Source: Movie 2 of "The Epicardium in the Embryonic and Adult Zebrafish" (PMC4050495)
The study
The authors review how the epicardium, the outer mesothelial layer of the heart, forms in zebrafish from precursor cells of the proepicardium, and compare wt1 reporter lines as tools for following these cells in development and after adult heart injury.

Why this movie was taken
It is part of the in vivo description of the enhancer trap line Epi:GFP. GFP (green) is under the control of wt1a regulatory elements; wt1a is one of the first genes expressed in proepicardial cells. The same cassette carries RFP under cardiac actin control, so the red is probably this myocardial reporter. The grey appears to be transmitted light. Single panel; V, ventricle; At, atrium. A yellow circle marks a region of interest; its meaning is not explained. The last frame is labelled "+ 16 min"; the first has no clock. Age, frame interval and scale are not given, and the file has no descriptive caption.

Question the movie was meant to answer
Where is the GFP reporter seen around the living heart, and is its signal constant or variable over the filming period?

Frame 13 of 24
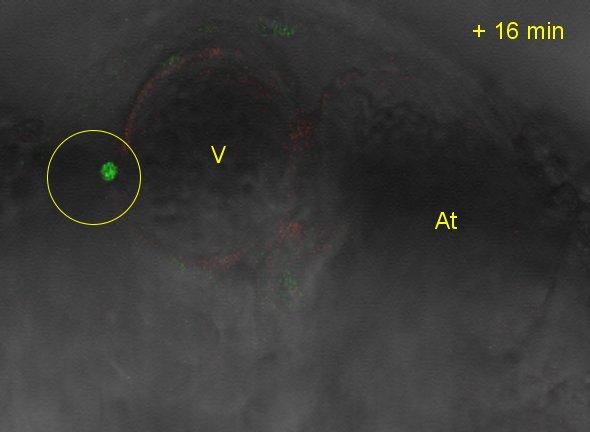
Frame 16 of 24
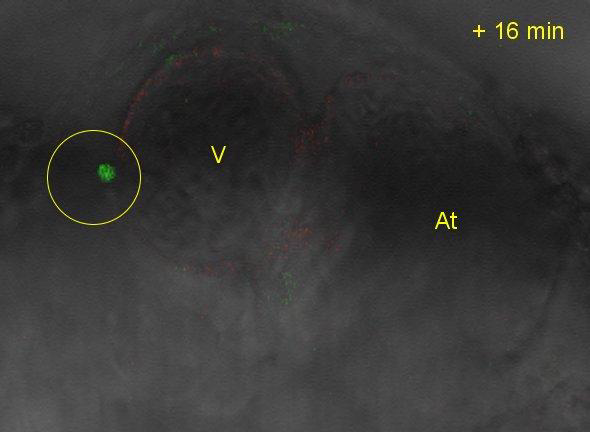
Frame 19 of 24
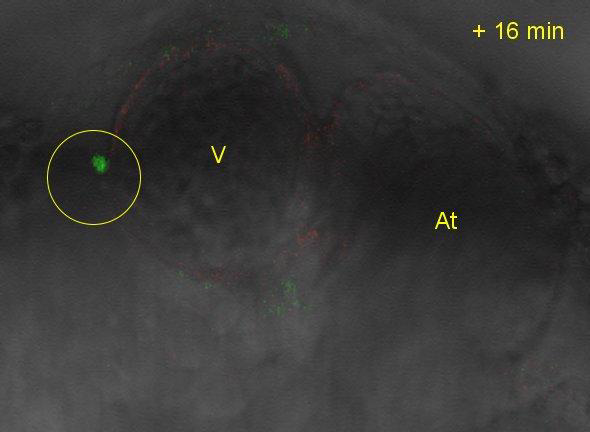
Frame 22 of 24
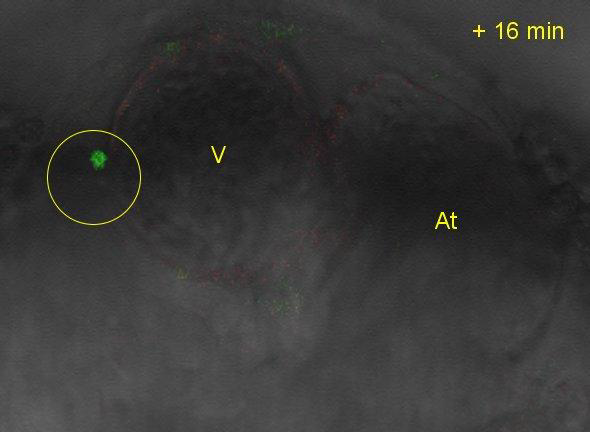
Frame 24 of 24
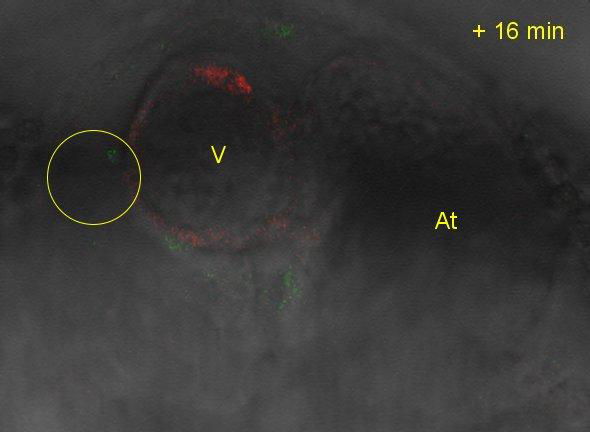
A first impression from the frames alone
The round wt1a-reporter cell may creep along the ventricular wall on top of its beat-locked motion. Seen in the frames: the distance toward and away from the wall follows ventricular size, but position along the wall does not sort cleanly by size. From frame 16 through 19 and 22 to 24 the cell sits progressively nearer the outer curve. Frame 24 has the smallest ventricle of these poses, so a simple back-and-forth path should put the cell near its frame 13 position. Instead it lies farthest along the wall. Inference: either the cell drifts slowly along the myocardium in real time while the beat moves it in and out, or it follows a curved or looped path within each beat. Drift would suit a floating or crawling cell, and a loop would suit fluid driven around a closed path. My earlier note, which assigned all the small shifts to beat phase, may be incomplete. Frame 24 shows only a faint partial profile, so its centre is uncertain, and the shift is about one cell width or less.

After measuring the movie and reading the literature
Heart cell's apparent creep tangled with beat timing
A glowing round cell beside a fish embryo's heart really does shift along the heart wall by about half its width or more over four clear views, but the views were taken at slipping moments of the heartbeat, so the movie cannot show that the cell creeps and beat timing is the likelier cause.

The question is whether a round wt1a-reporter cell beside the ventricle creeps along the heart wall in addition to its motion with the beat. The test that would decide it, comparing the cell at the same beat phase at different times, cannot be run here: one cell, one movie, four clear views, none a true phase repeat.

The shift is real. The cell's centre moves from (108.6,170.8) in frame 13 to (98.2,158.6) in frame 22. It rises in two of three intervals and not between 13 and 16. Static tissue moves 2 px or less, so the stage did not drift.

What stills hide is that the heart pose is slipping. In the first half, frames 1, 4, 7 and 10 resemble each other. In the second, frame 13 resembles 16 but not 19 or 22. The clear views sort by ventricular size, contrary to the first reader, except for frame 24. The gap to the red wall just above stays 19-23 px in all four, so the in-and-out motion belongs to the wall.

Motion along the wall is less settled. A green patch on the upper ventricular edge shifts with the cell: -0.4, -8.2 and -11.3 px against +1.0, -7.3 and -12.3. But a lower patch moves the opposite way, by +5 to +11 px. Even stretching between them predicts almost no vertical shift at the cell, leaving about 12 px unexplained. Uneven contraction or twist could supply it, but neither was measured. My first analysis relied on the upper patch alone and was too confident.

Frame 24 also counts partly against a pure phase effect. Its ventricle is smaller, yet the cell does not return. Only a cap is lit, 9 px high instead of 16-18. If the lower half was missed, the centre moves down 4-5 px, close to frame 22 but not to frame 13.

The likeliest account is still a curved, beat-linked path sampled at slipping phase, at about 70%. Cell steps coincide with pose steps, and a crawl of over half a cell width in what seem a few beats would be very fast, though the frame interval is not given. Slow drift and a fluid-driven loop each keep about 15%.

The authors cite this movie for cells that switch on GFP after adhering. None of the four figures plots the motion, and Movie 1 cannot test it. Carriage by pericardial flow, and contraction-dependent spreading, are already described. The need for phase-locking before judging migration on a beating heart is known. Creep is neither shown nor excluded; sampling is the better-supported explanation.

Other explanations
1) Slow drift or crawling along the wall: about 15%. For: unexplained shift grows in order (about -2, -10, -13 px) and f24 lies farthest. Against: it is fully confounded with beat phase; no rise f13-f16; the regular three-frame pose cycle suggests closely spaced beats, making half a cell width very fast for a crawl (inference; frame interval unknown).
2) Unattached cell on a fluid-driven loop within each beat: about 15%. For: visible in essentially one pose class, missing in the large-ventricle frame 14, so the path is curved or out of plane; f24 off the simple line. Against: steady gap to the wall over four returns.
3) Stage or fish drift: excluded, static tissue 2 px or less.
4) Centroid error: negligible in f13-f22 (about 0.1 px); about 4-5 px possible in f24.

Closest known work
PMC6858381 (passages opened) is nearest for the confound: intra-beat motion must be phase-locked before cell migration on a beating zebrafish heart can be observed, and phase-lock can be lost; different cells (immune cells) in the passages read.
PMC4050495 (opened): source; cells read as adhered, flow carriage reviewed, no track.
PMC4048602 (passages opened): nearest for biology; PE cells reach the heart by a bridge or as free-floating clusters, and expansion over the heart needs contraction; no within-beat track in passages read.
PMC6633599 (passages opened): epi:GFP line; heartbeat-driven flow frees PE cells, which float and adhere.
PMC7754311 (passages opened): PE cells carried around the beating heart until they attach.
Ref 35 of the source (primary study) was not found in the searches and not read. Left as new: only an unproven along-wall shift of one cell.

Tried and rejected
Earlier claim that the wall leaves only 2-3 px unexplained: withdrawn, because it used the upper patch alone and the lower patch moves oppositely. Visible lower end of the red wall as a landmark: also rises (about 153, 156, 132, 117) but depends on threshold, brightness and focus. Template matching on the upper-left wall gave dy +1, -13, -5 with scores 0.75, 0.39, 0.40, disagreeing with both patches at f22; on the lower wall dy +6, +15, +16 (0.47-0.51), downward like the lower patch. Whole-frame PCA phase mixed clip and pose. Sub-pixel registration failed on a library option. Red wall on the cell's own rows is too dim and partly masked by the yellow circle.

